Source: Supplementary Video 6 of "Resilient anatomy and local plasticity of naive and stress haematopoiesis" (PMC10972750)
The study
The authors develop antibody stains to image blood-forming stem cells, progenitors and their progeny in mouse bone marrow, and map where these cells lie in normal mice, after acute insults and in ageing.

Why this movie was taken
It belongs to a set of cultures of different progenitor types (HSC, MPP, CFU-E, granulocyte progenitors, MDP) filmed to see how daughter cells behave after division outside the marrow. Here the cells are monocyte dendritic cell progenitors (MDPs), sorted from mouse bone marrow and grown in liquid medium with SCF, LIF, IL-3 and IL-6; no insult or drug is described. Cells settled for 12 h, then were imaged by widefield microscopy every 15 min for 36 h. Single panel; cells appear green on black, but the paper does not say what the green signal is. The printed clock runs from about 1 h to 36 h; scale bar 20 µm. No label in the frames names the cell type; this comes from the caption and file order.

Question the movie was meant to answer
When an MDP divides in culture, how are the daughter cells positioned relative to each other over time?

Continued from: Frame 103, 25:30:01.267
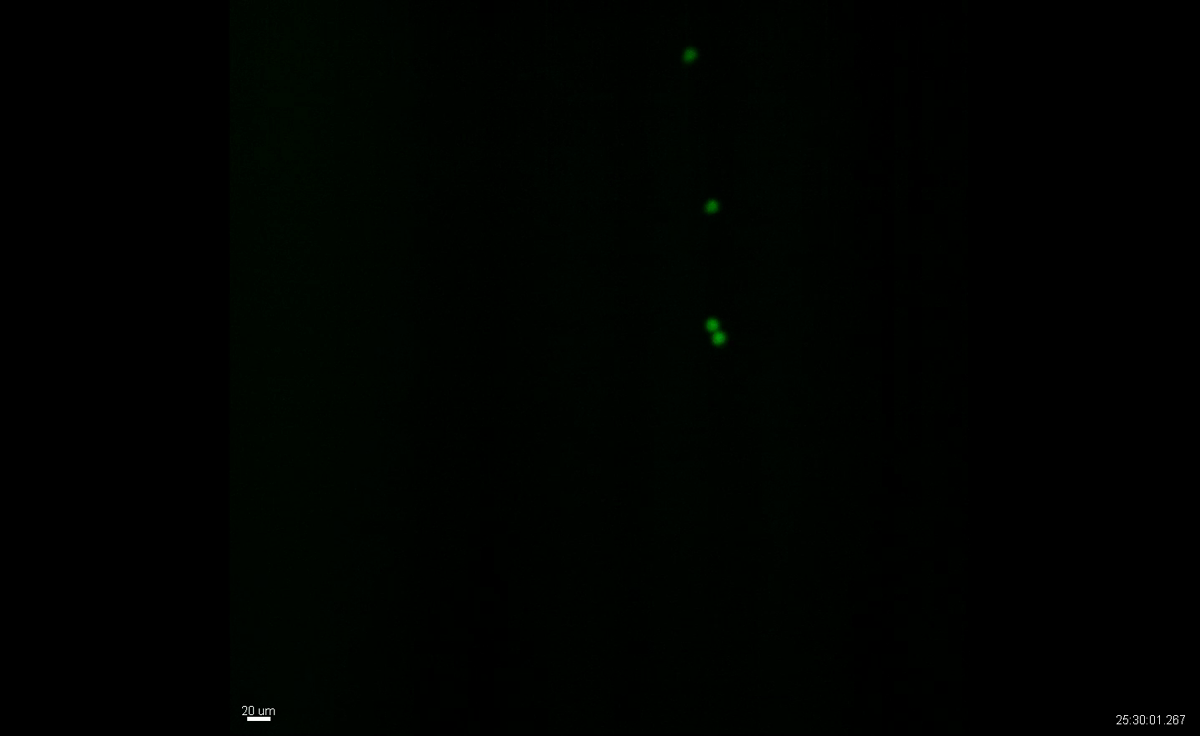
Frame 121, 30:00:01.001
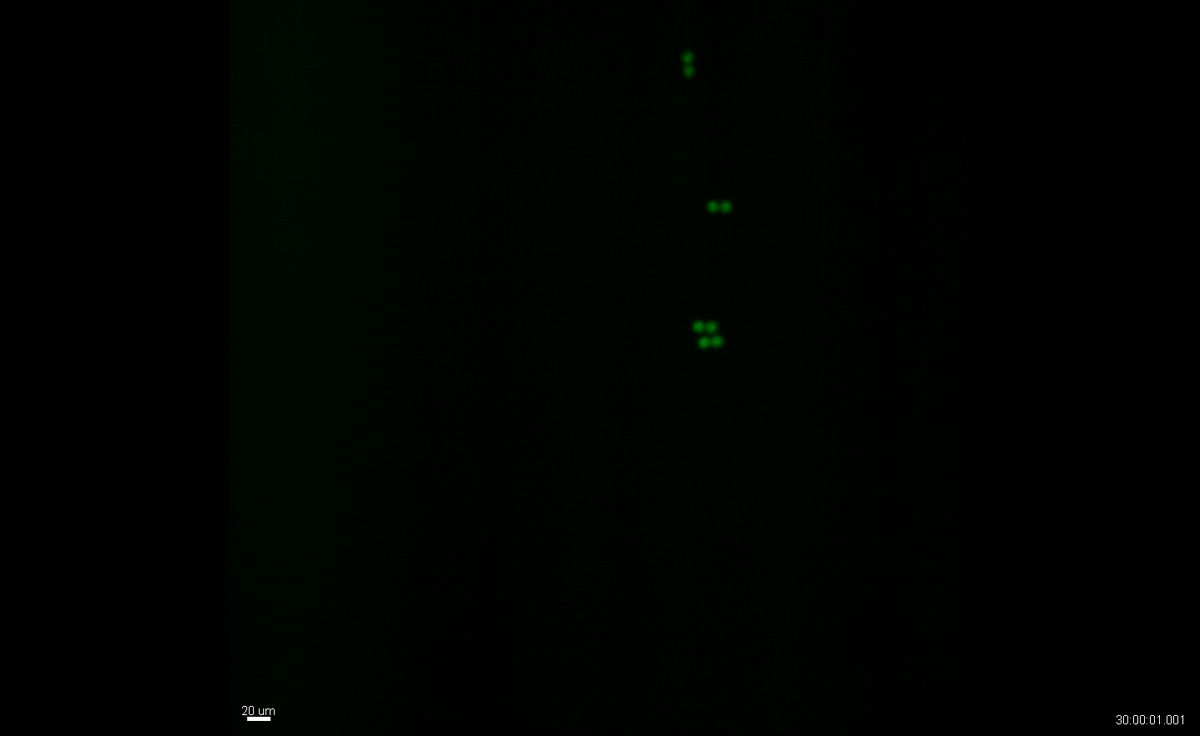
All four MDPs divide again, giving eight cells. One member of the attached pair divides between 28:15 and 28:30, and the other three all divide between 29:15 and 29:30, although they lie up to more than 200 µm apart. Cycles of about 10.3-11.5 h are slightly shorter than the last, so proliferation is not slowing, and relatives again keep similar timing.

Every new pair is in apparent contact at about 10-12 µm, but most are under 45 min old, so a midbody could still link them. The attached family forms a compact group of four; both divisions run nearly at right angles to the line joining the original sisters, perhaps because contact orients the spindle, though two events cannot show it.

The two formerly mobile cells stop at about the same time, near 25:30, and stay almost still for nearly 4 h before dividing, longer than mitotic rounding alone would explain, which weakens the idea of inherited mobility. Motility may have fallen in both, or flow may have subsided. The cells widen and brighten as they approach division. Each new daughter then carries a little under half of its mother's signal once shared brightness changes are allowed for, so splitting the label between daughters explains most of the post-division drop.

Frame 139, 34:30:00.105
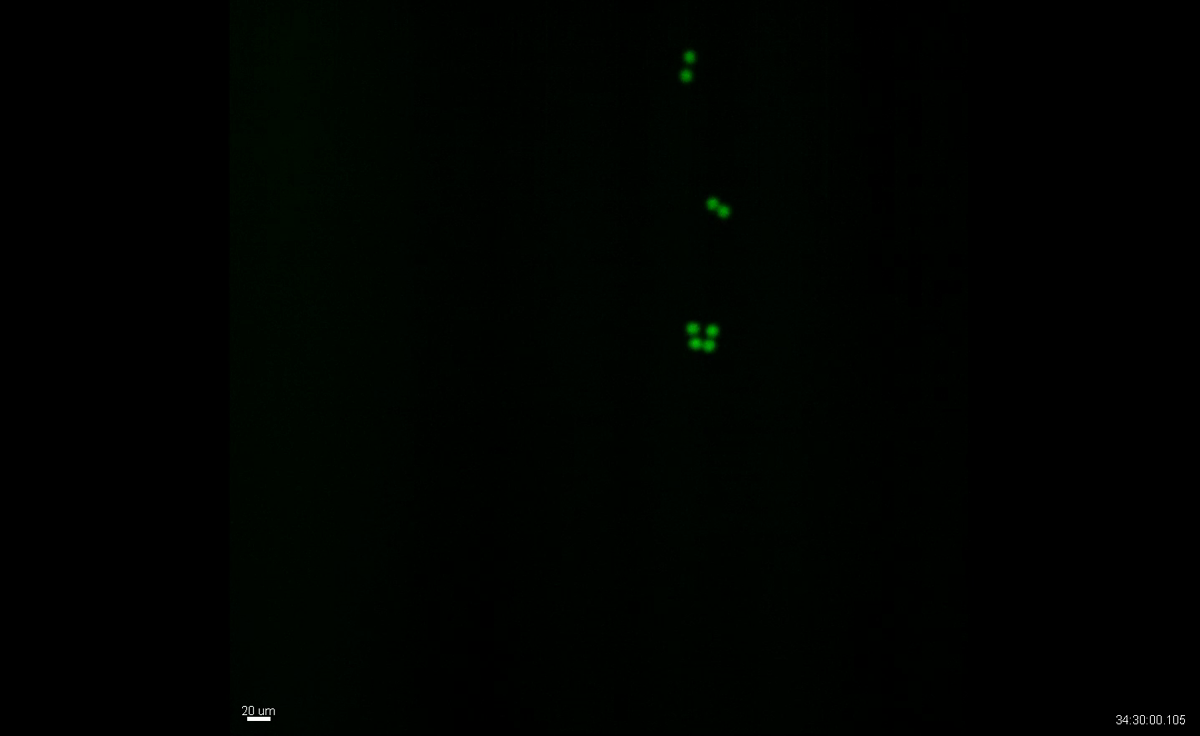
The eight MDPs remain in their three family groups, and the daughters loosen or pivot without dispersing. None divides, as expected 5-6 h into cycles of 10-13 h.

In the group of four, one sister pair eases from about 11 to 16 µm apart between 31:30 and 33:45, opening a visible gap. Each of these sisters still lies about 12 µm from a cell of the neighbouring pair, so cousin contact or low motility, rather than a sister bridge, keeps them in the group. Of the formerly mobile cells, one's daughters drift to about 15 µm apart, while the other's stay near 11 µm as their axis turns by about 30°, so that junction can pivot.

First-generation sisters were already 25 µm apart within an hour, so separation is much slower here. Adhesion, weaker crawling or calmer medium could each explain this. All eight cells gain roughly 60-70% in total signal and widen slightly, as growing interphase cells that keep making their label would. Brief peaks on top of this rise, such as at 33:45, occur in every cell at once and are probably focus shifts, so brightening alone does not signal mitosis.

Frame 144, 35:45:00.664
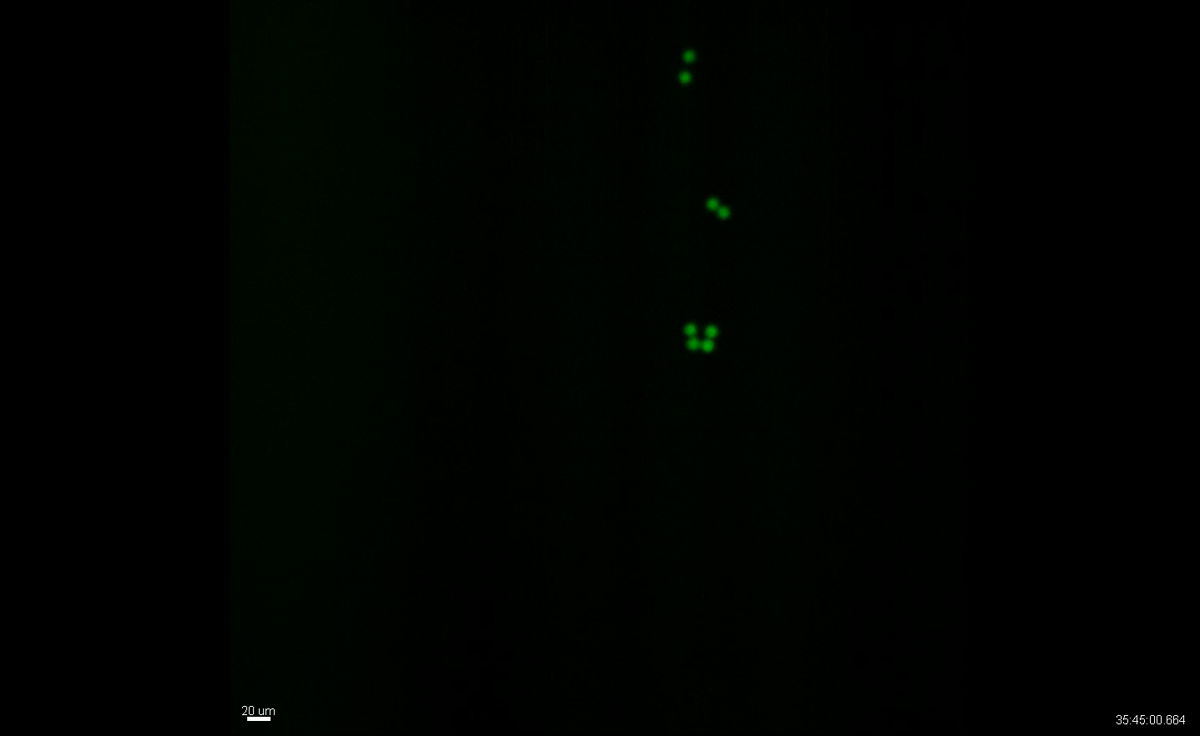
The eight MDPs hold their three family groups to the end, with no division or visible cell loss, so survival and the lull between divisions both continue at 6-8 h of age. Changes are only a few micrometres: in the most isolated pair, sisters ease from about 15 to 17 µm apart, while the other isolated pair stays near 11 µm. In the group of four, the opened sisters remain about 16-17 µm apart and the touching sisters about 11-12 µm.

By about 6 h, the first-generation sisters and one second-generation pair were more than 100 µm apart, so youth alone does not explain the closeness. The most isolated sisters show a gap and have no cousin nearby, yet barely move; low motility, substrate attachment or calmer medium explains them better than sister adhesion, although adhesion may still hold the touching cells.

In this one lineage, MDP sisters can disperse or cluster; division alone does not fix their spacing.

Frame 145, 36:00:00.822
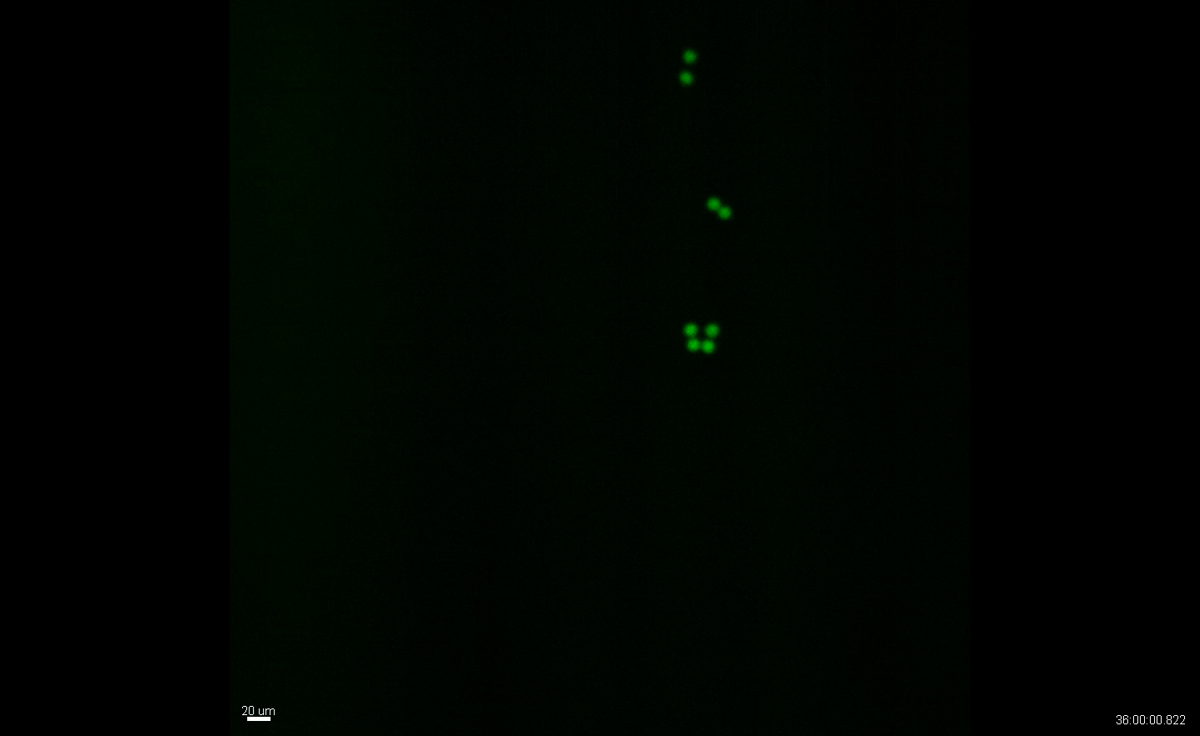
The eight MDPs do not visibly change over the last 15 min: none divides, dies or leaves its family group. All of them shift together by only about 1 µm, which points to slight stage or medium movement and not crawling. Sister spacing also holds within measurement error, at about 17 µm in the most isolated pair and 11 µm in the other isolated pair. In the group of four, the opened sisters stay about 17-18 µm apart and the touching sisters about 11-12 µm.

The cells are now roughly 6-8 h into cycles that previously lasted 10-13 h, so the absence of mitosis is expected and does not show that they have stopped proliferating. Their stillness fits low motility or settled attachment, with adhesion possible only where cells touch. Filming ends before the next division, so whether these groups would later disperse, as the first sisters did, remains open.

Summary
A mouse MDP, a committed monocyte and dendritic cell progenitor, proliferates without marrow stroma through three rounds of division, with no visible cell loss. SCF and IL-3 probably supply most of the growth drive, with IL-6 and LIF in support, although this movie does not test any of them. The founder moves nearly 200 µm between 1:00 and 5:15, then divides between 5:30 and 5:45. Its daughters part, meet again near 8:15 and are about 105 µm apart by 12:00. They divide at 17:45-18:00 and 18:30-18:45. One new pair stays in apparent contact, while the other is about 120 µm apart by 24:45. The four divide between 28:15 and 29:30, giving eight cells that remain in three family groups until 36:00. Cycles last 12-13 h, then about 10.3-11.5 h. Founder and first daughters share one heading until about 9:45, so early drift is possible; later, cells moving in different directions favour intermittent amoeboid crawling, although local flow remains possible. Sister spacing probably reflects motility together with any remaining adhesion or midbody bridge.

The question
MDP daughters start in contact, but their later spacing varies. First-generation sisters are about 9 µm apart at 6:00, reunite near 8:15, then stay roughly 76-134 µm apart from 12:00 until 17:45. In the second generation, one pair separates to about 120 µm by 24:45 while the other stays in apparent contact until its members divide. Third-generation pairs begin at about 9-12 µm and are only 11-18 µm apart at 36:00. No pair is more than 50 µm apart 2 h after division, so wide separation takes longer. For contrast, the granulocyte progenitor sisters in the companion Supplementary Video 5 stay within about 13 µm for over 7 h. The movie answers clearly for this family, but only partly for MDPs generally: there is one founder, no flow control, and the last generation is followed for only 6-8 h.

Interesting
1. Sisters and cousins divide within about 1.25 h of each other, and three of the four second-generation cells divide in the same 15 min (29:15-29:30) although up to more than 200 µm apart. Inherited cell-cycle timing could explain this, as could shared medium. The timing is clear; the cause is uncertain. Comparing sisters with unrelated MDPs in the same well, using a FUCCI cell-cycle reporter, would test it.

2. The two mobile cells stop together near 25:30, more than 120 µm apart, and the last generation barely moves. This could mean differentiation, gradual substrate attachment or calmer medium. The halt is clear, but I have low confidence in any cause. Passive beads would measure flow; an F-actin reporter and blocking integrins or myosin II would test crawling and attachment.

3. The label is split between daughters but regained as they grow: the family's total signal is about three times higher just after the third division than just after the first, and about five times higher by 36:00. This fits an expressed fluorescent protein better than a dye that only dilutes. Confidence is moderate, because focus shifts change brightness between frames and the display may not be linear. Confirming the reporter, and blocking translation, would test it.

